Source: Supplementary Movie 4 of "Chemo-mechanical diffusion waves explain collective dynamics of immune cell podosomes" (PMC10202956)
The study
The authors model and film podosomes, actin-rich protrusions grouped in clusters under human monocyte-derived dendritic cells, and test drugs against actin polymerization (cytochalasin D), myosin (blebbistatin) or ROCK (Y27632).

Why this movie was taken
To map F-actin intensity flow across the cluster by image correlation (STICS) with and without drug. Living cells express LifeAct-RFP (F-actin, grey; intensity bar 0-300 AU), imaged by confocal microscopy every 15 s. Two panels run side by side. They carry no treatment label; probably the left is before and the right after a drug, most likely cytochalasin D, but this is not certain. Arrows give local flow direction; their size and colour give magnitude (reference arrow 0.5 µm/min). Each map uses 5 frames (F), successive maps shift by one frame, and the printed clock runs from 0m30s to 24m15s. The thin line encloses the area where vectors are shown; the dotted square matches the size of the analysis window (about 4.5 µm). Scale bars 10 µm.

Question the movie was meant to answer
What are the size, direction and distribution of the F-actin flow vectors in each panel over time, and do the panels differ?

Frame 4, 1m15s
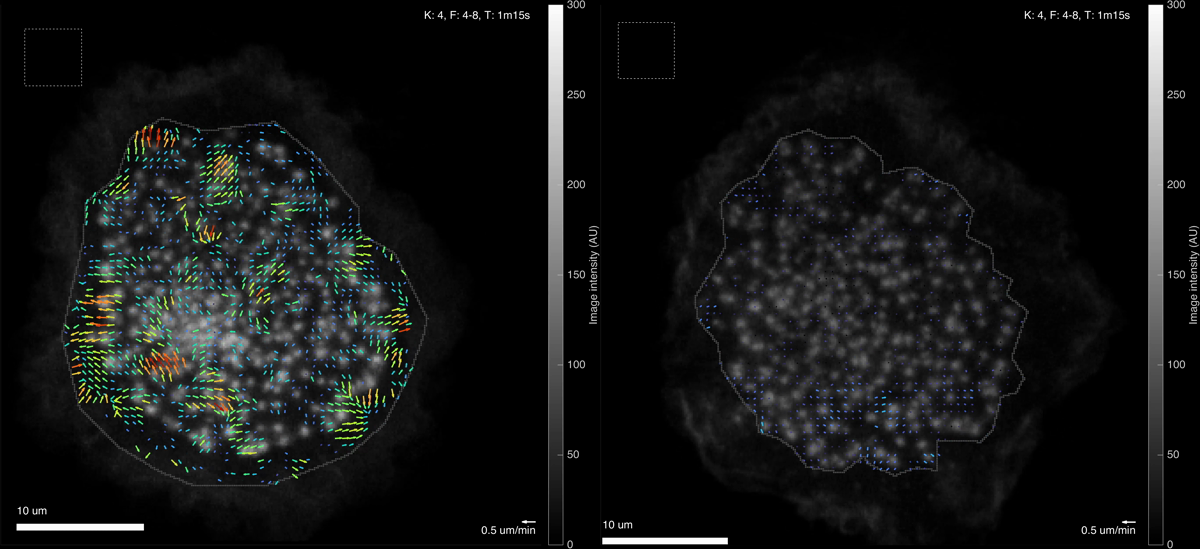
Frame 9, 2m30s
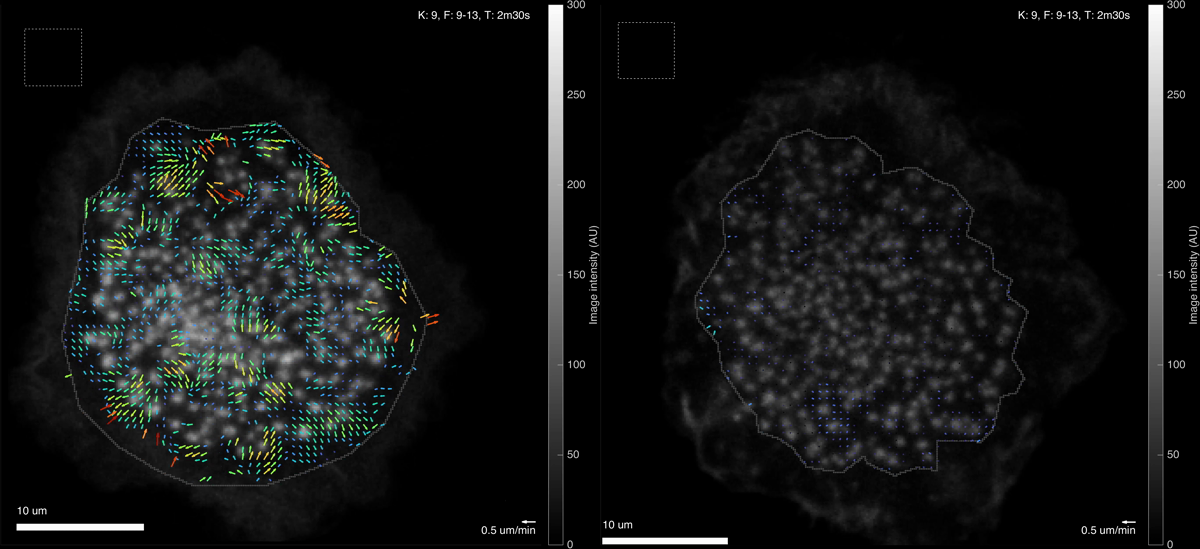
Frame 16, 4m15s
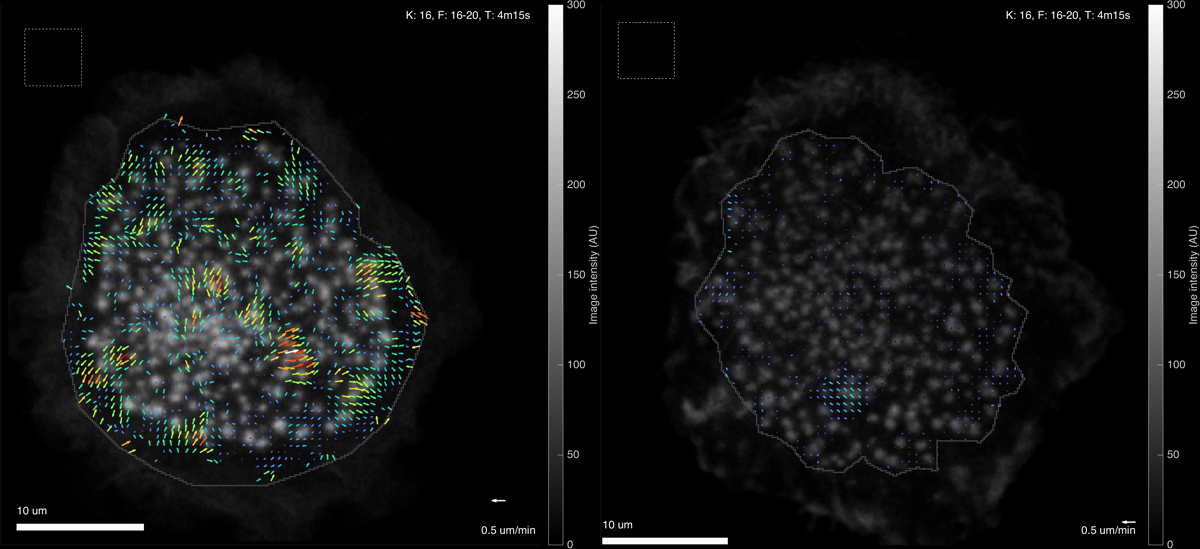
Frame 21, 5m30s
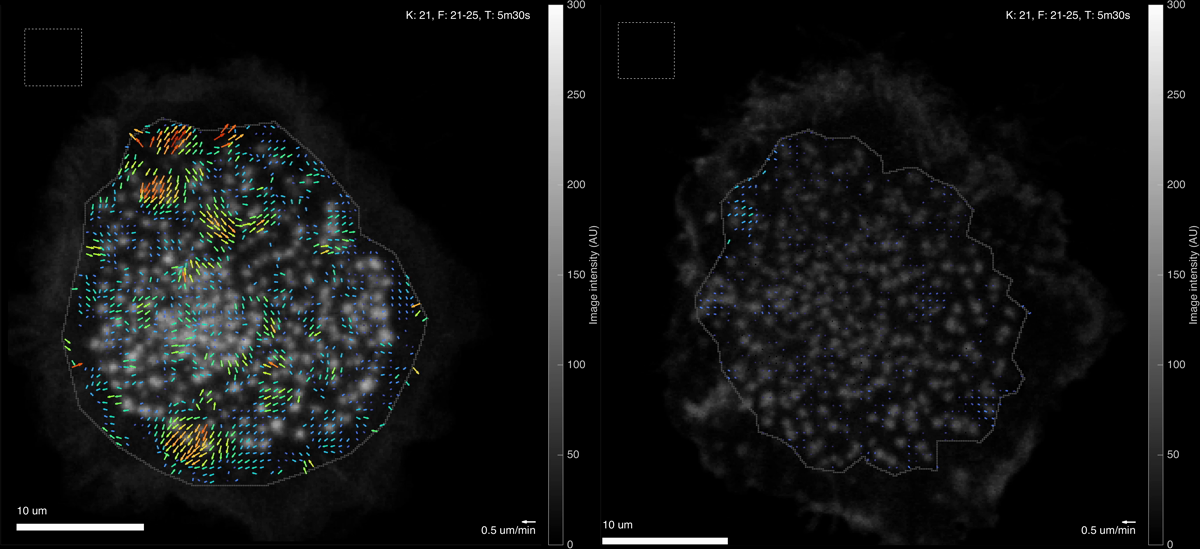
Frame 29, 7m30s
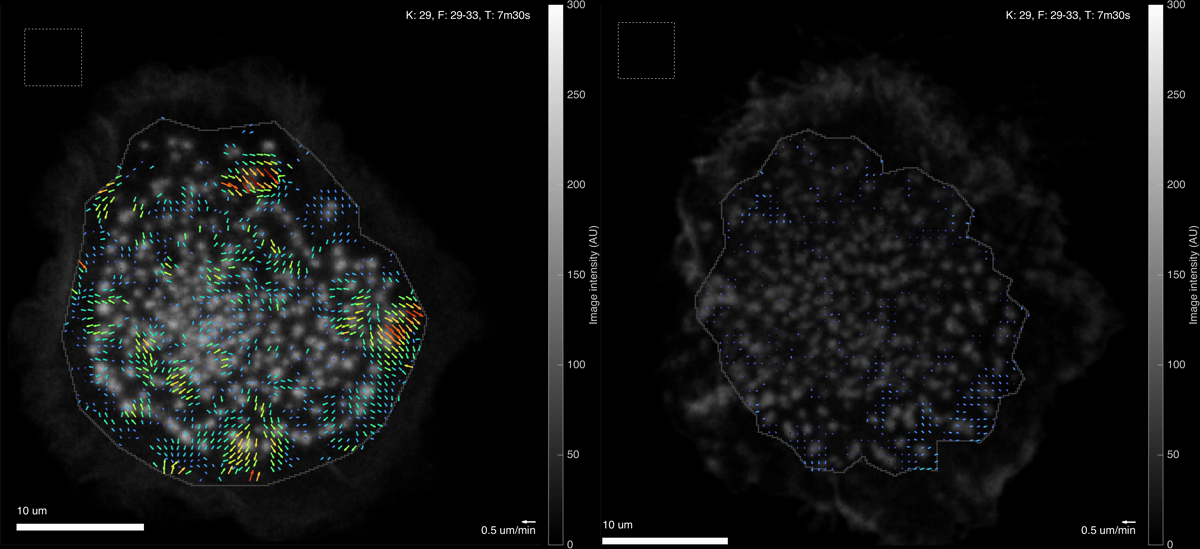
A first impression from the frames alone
Cores fade together in place: lateral flow and pattern turnover stop while core number is still intact. Seen: by 1m15s most vectors have nearly vanished. The interior core pattern then stays recognisable and about as numerous to 13m30s while its contrast falls to about half. In the left recording of the same cell, individual cores appear and vanish within minutes. The right cluster therefore does not lose podosomes one at a time; the whole array freezes and dims. Inference: blocking actin dynamics may stop both birth and death of podosomes, with each core slowly shrinking on a fixed adhesive footprint. Lateral coordination would then be more sensitive to polymerization than core survival is. Earlier work (PMC5062568) reports slowed flow with cores retained; the joint freezing of turnover and graded dimming in place is the less explained part. Limits: no treatment label, and one cell.

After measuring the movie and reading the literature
Podosome pattern freezes, then cores dim in place
In one immune cell given cytochalasin D, the actin cores under the cell almost stop being replaced and most then dim gradually at nearly fixed positions, whereas before the drug the same cell's cores came and went within minutes.

The limits come first. This is one treated cell, without vehicle control, washout or ring marker, and the moment of arrest was not filmed. What is seen is firm; the cause of the dimming is inferred.

Before the drug, actin cores in this dendritic cell appear, collapse and are replaced within minutes. The pattern keeps about 0.3 correlation with itself after five minutes, and 10% of 205 tracked cores last eleven. A second untreated cell also turns over, somewhat more slowly.

After cytochalasin D the interior of the same cluster stands still. Correlation after five minutes is 0.80-0.86, or 0.73 with the left panel's denser arrow mask imposed; 66% of 149 cores are tracked for eleven minutes, and lasting births fall from about 27 to 6 per minute. By one method in both panels, abrupt loss occurs at 3 of 137 core sites against 146 of 185 before, and regrowth at 0 of 137 against 83 of 185. The first drug frame is already frozen, about one minute of normal turnover away from the last control frame.

Then most cores dim. Contrast falls to 65% between 1m15s and 13m30s, less than the first reader's half, though core amplitude falls to about 0.55. Only 5 of 137 sites are near empty by then; random loss predicts 31%. Core number holds, 141 to 138, and later drops to 87. Drift is about 0.2 um and core width is constant. Against full synchrony, 24 of 137 sites keep over 80% of their intensity, and the lower rim breaks into clumps. Single-trace step fits do not discriminate.

Peripheral actin brightens while cores fade and the control loses little contrast, so bleaching alone is unlikely, but it is not excluded as a contributor. The best reading is that without polymerization cores are neither born nor abruptly lost, and lose F-actin slowly. The fixed adhesive footprint is untested, and reported vinculin loss speaks against it.

Much is known. PMC5062568 reports stopped flow with cores kept in 11 cells; PMC9253342 reports thinner surviving cores after ten minutes; the source paper reports slower flow and weaker oscillations and models lower cores. New here are the counts and fade course. Supp. Fig. 8A shows near-zero long-range correlation under drug, whereas this movie gives 0.6-0.7. I suspected histogram matching, but applying it left 0.5-0.6, so that explanation is withdrawn and the difference stays open. The group's 2013 paper could not be read and may lower the novelty further.

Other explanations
1. Bleaching or changed excitation. For: no vehicle control, laser setting unknown, control contrast also falls 11% in 24 min, and intensity outside the main cell body in the right panel halves too (11.1 to 5.2), though the far corners are zero throughout. Against: right contrast falls 61% in the same time and peripheral actin brightens; it cannot explain arrested turnover. Main cause of dimming about 10%; minor part likely.
2. Focus shift or membrane lifting. Against: constant core half-width, brighter periphery. For: height change is not measured. About 5-7%.
3. One-by-one loss with survivors averaged. Against: 5 of 137 near-empty sites vs 31% expected, one broad peak. The step-fit test could not exclude it. About 3%.
4. Overlay or display artefact. Against: left-mask control 0.73; same 0-300 scale bar in both panels, displayed values unsaturated. About 2%.
5. LifeAct displacement instead of actin loss. Not excluded here; cryo-ET of cytochalasin-treated macrophage cores shows less dense filaments. About 5%.

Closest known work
Nearest: PMC5062568 (passages opened; its figures and movies not seen). Same lab, cell type, probe, dose. Flow falls after cytochalasin D (11 cells) and latrunculin A (11 cells); cores called intact; vinculin leaves, talin flow slows. Left as new: counted arrest of births, abrupt losses and regrowth, and the gradual fade over 24 min, in one cell.
PMC9253342 (passages opened): macrophages, 2 uM for 10 min; radial filaments lost, remaining cores less dense. Same: thinned surviving cores. Differs: fixed unroofed snapshots, no time course.
PMC10202956 (source, opened): flow and oscillations reduced; dimming only as model or citation.
PMC6858452 and PMC5802837: no match, and only latrunculin biochemistry, for the drug terms searched.
Not read: van den Dries et al. 2013, cited in the peer review file, did not come up in the search; it may already contain these intensity time courses.

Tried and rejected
My earlier idea that the paper's histogram-matching correction hid the shared dimming: tested and withdrawn. Matching the displayed panel to its first frame lowered long-range core correlation only from 0.60-0.68 to 0.50-0.59 (plain intensity 0.82-0.86 to 0.66-0.74), not to the near zero in Supp. Fig. 8A. The mismatch with that figure is unexplained; its cell, crop or processing may differ. Dividing out the mean fade does give near zero beyond 1.5 um, but that is expected from the operation.
Earlier abrupt-loss comparison used different methods in the two panels; replaced by one method. Contrast values for frames 4 and 53 corrected. Overlay artefact, random single-core loss, defocus and bleaching as sole cause: tested, see rivals. Step-versus-line fits: uninformative. Fade rate vs initial brightness, r=-0.4: not claimed, regression to the mean and background floor.

